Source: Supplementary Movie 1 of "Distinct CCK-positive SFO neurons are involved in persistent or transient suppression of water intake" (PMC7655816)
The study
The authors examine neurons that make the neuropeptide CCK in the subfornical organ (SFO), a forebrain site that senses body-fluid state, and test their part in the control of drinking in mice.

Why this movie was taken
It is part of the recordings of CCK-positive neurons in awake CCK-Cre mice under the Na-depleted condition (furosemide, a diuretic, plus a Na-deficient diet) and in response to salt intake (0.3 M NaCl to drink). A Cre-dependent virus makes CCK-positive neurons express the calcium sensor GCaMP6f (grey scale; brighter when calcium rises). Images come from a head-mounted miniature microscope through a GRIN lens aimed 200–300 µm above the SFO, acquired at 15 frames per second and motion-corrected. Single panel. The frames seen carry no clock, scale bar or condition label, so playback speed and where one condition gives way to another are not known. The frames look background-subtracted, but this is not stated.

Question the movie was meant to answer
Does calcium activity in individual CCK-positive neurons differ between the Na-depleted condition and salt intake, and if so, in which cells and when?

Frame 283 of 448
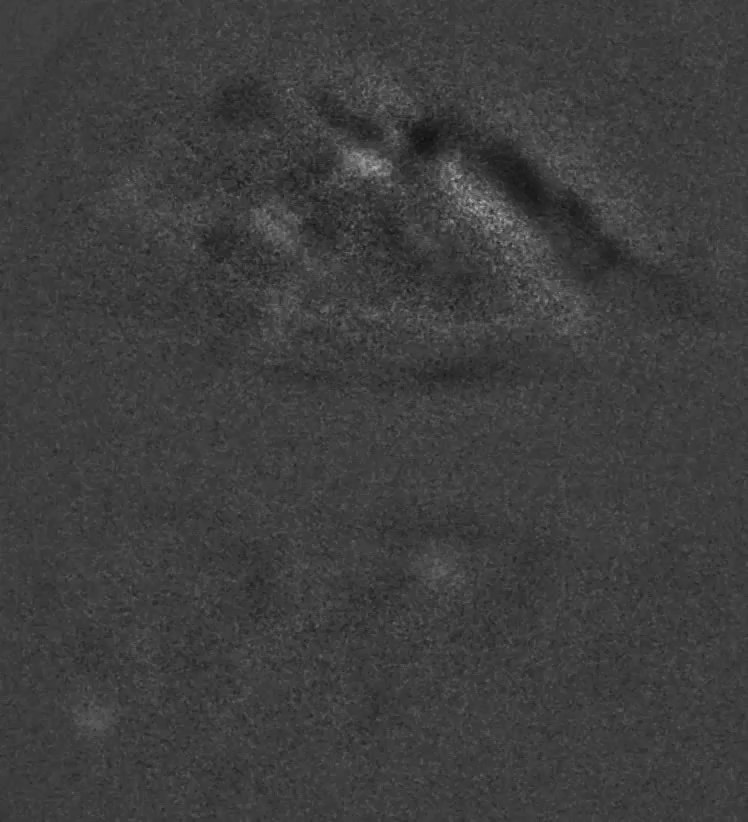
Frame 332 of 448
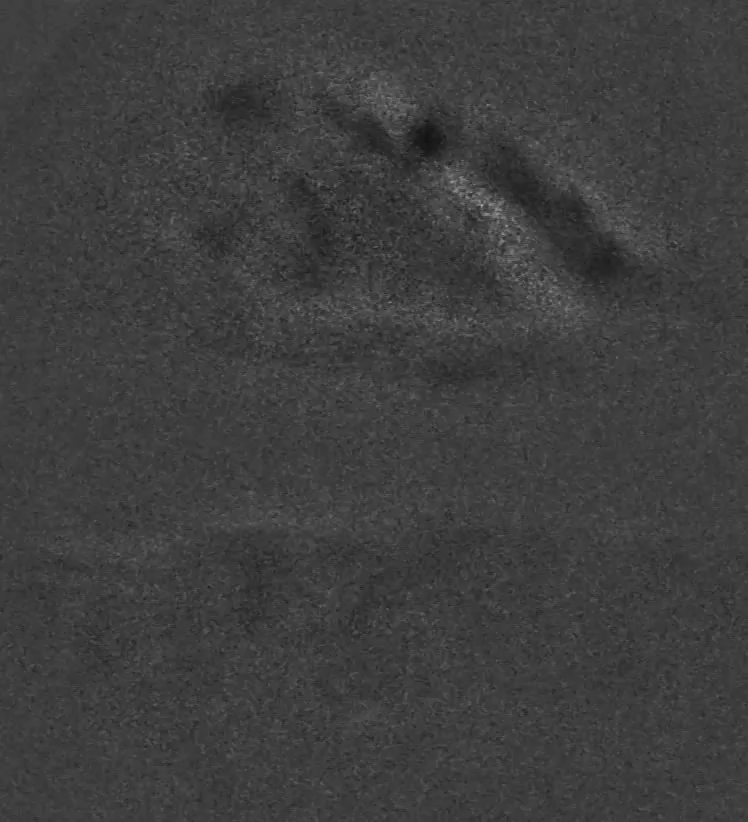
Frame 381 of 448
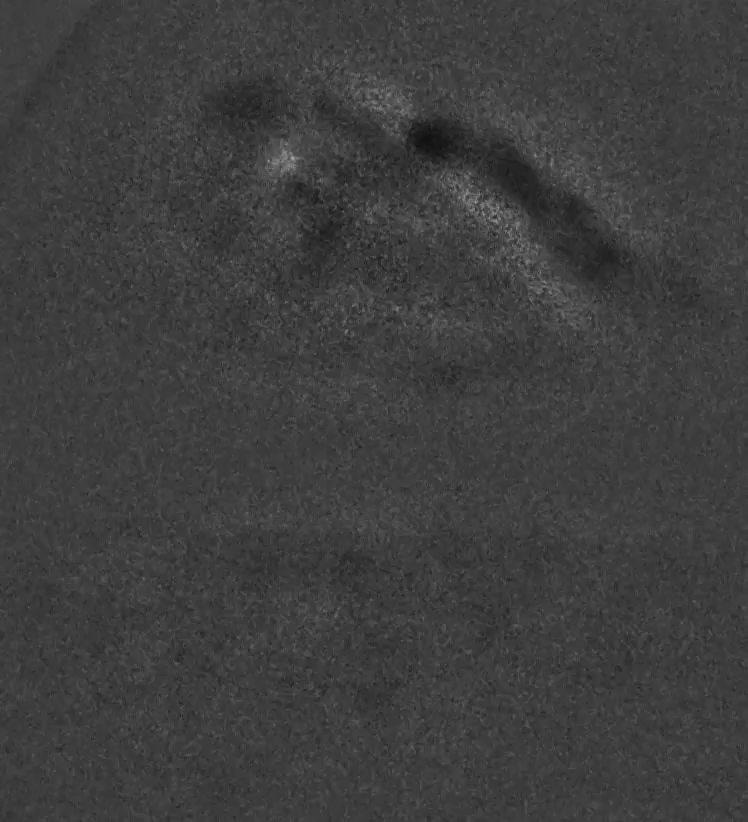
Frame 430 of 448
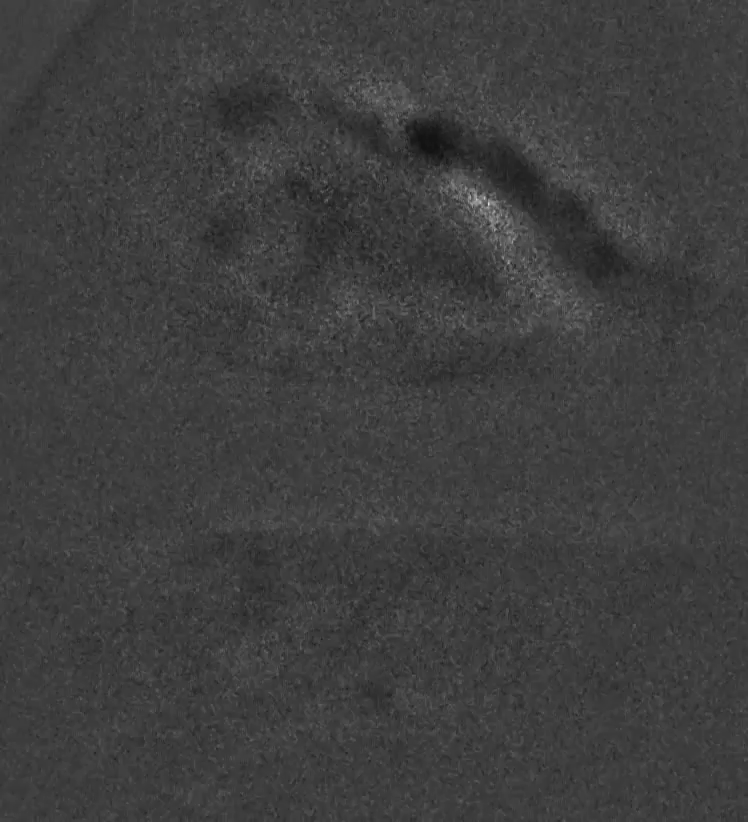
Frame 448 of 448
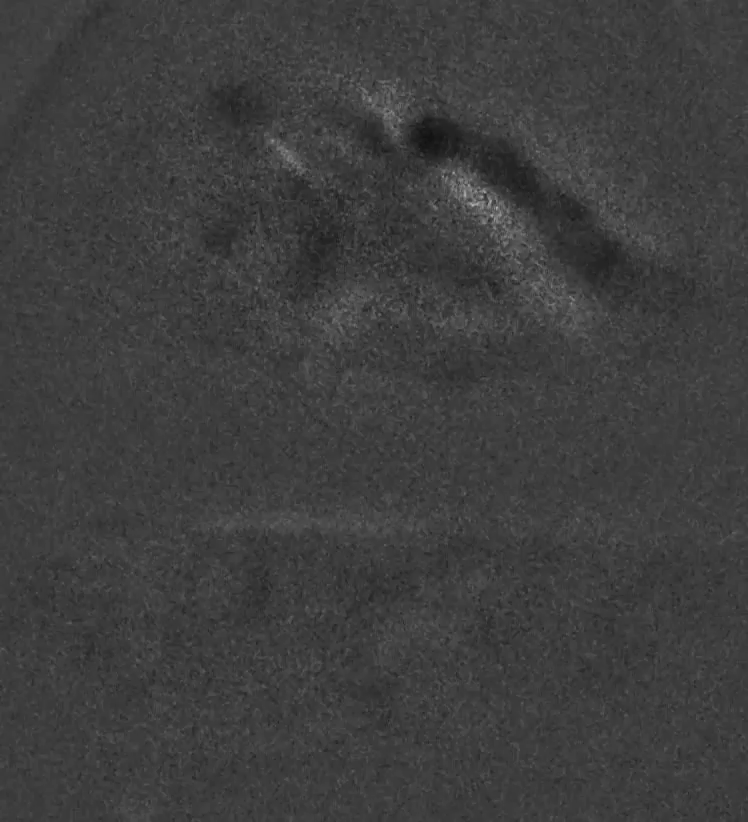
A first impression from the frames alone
The clearest restored transients coincide with displacement-like streaks. The strand-bearing cell (293), the lower pair with upper patches (348), and the diffuse patch below the row with a small arc lower down (436) all appear while straight lines are bright. The cells could be tied to movement, arousal or licking, or tissue shift could create the signals. The relation is not one-to-one: lines are strong at 370 with little cell signal, and the compact cell at 348 fades while they remain. Behaviour-locked cells are therefore a real alternative to the earlier idea of neurons merely independent of sodium.

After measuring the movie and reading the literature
Main cell flashes not reliably tied to streaks
In one mouse-brain recording after salt intake, none of nine flashing spots individually tracked the streaks that suggest slight tissue movement, although other faint spots did, and whether the flashes follow the animal's behaviour could not be tested.

After salt intake most CCK neurons seen in the sodium-depleted recording go quiet, but a few still flash. The first reader noticed that three flashes share frames with straight bright lines and asked whether movement or behaviour explains them. Behaviour cannot be tested for this movie: there is no behaviour record, shift log or calcium-insensitive channel. What can be tested is timing and shape.

The frames are described correctly: line brightness is at the 81st-87th percentile in all three. But the line is above its flanks in 99% of restored frames, and stills mislead about timing. The compact cell peaks at 341, with the line at its 9th percentile, and is decaying at 348; the strongest line maximum, 366, has little cell signal.

None of nine flashing spots individually follows the line. Six episodes give p 0.34 for peaks and 0.54 for onsets, and 3 of 6 onsets fall on a rising line, as chance predicts. Six planted, fully locked events were detected (p 0.006); four of six only reached p 0.078, so a partial link would be missed.

Three results point the other way. The summed nine-spot trace is weakly correlated with the line (r 0.33, p 0.026 uncorrected); the three clean cells alone are not (p 0.21). Of 69 local maxima across the restored field, 11 follow the line against 3.5 expected (p 0.02), and in the depleted clip the strongest single correlation is also beyond chance. Many of the 11 lie beside visible streaks, so I infer moving edges rather than cells. In Movie 2, average activity does not follow body motion, yet 8 of 35 spots do at the spout, where drinking is confounded with motion.

The strand cell, compact cell and lower patch are nearly purely positive, as expected for calcium rises, although the lower patch drifts 6.9 px. The bottom-right streak at 345, and perhaps parts of the upper patch at 348 and the arc at 434, look dipole-like and could be displacement. That the lines themselves are residual displacement or focus change is inference.

The paper plots sparse residual events after salt (Fig. 5), reports no group 2 activation by empty licking (Fig. 6) and no significant group 1 change at intake start. I found no streak analysis. Motion effects on calcium signals are well known.

Conclusion: in this one clip, ordinary residual transients probably sit beside an ordinary motion artefact that contaminates some weaker spots (65%). The main flashes are not shown to be locked to it; a weak behavioural link remains open.

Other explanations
1. Tissue shift creates the signals. For: 11 of 69 restored local maxima follow the line (p 0.02); at 344-349 the upper field changes abruptly with dipole-like bottom-right streak (-0.84) and upper patch (-0.50). Against: strand, compact cell and lower patch are monopolar, and registered upper-field shift is small (SD 0.45 px) and unrelated to the line (r 0.07); that registration cannot see focus change. Likely for streak-side spots, plausible for the arc and part of the upper patch; about 10% for the three main events (highest for the lower patch, whose centroid drifts 6.9 px).
2. Real cells partly locked to movement, arousal or licking. For: strand and lower-patch onsets on rising lines; summed r 0.33; 8 of 35 Movie 2 spots follow motion at the spout, where drinking is a confounder. Against: 3 of 6 onsets only, 0 of 9 ROIs; empty-bottle licking does not activate group 2 on average, though these may be other cells. Untested in Movie 1; about 15%.
3. Line waveform imposed by common processing. For: clip lines agree at equal clip time (r 0.46-0.52; 0.68-0.83 in a window chosen afterwards). Against: first 40 frames opposite (-0.36, -0.55), pixel noise uncorrelated. About 10%.

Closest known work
Nearest: PMC7655816 (source, opened): same cells and recording; reports reduced group 1 activity after salt, and no group 2 activation by empty licking; no streak or movement analysis. PMC7318612 (opened passages): axial brain movement from breathing, locomotion or licking alters apparent calcium signal after xy correction; two-photon cortex synapses, not one-photon SFO. PMC9518861 (opened passages): motion makes calcium-insensitive fluorophores fluctuate, corrected with a second channel; worms. PMC9265215 (not opened, abstract only): shake in one-photon head-mounted recordings. Nothing biological is left as new; only a caution about this movie's streaks.

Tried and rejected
Three-frame test (p 0.012) is post hoc and uses the compact cell's decay. Onset-on-rise idea: 3 of 6, p 0.54. Unsmoothed common-control subtraction: noise correlation near 0. Rigid upper-field translation: does not follow the lines. Same four cells in the depleted clip: r -0.43 to 0.38, no consistent sign. My earlier averages over the field (mean r 0.05, p 0.08) hid the 11 of 69 streak-following spots found in a check. My earlier Movie 2 null on mean activity hid the 8 of 35 in a check. First shape script gave no output, rerun in a check. Centroid stability is not a clean discriminator: line controls drift 4.4-4.6 px, less than the lower patch.

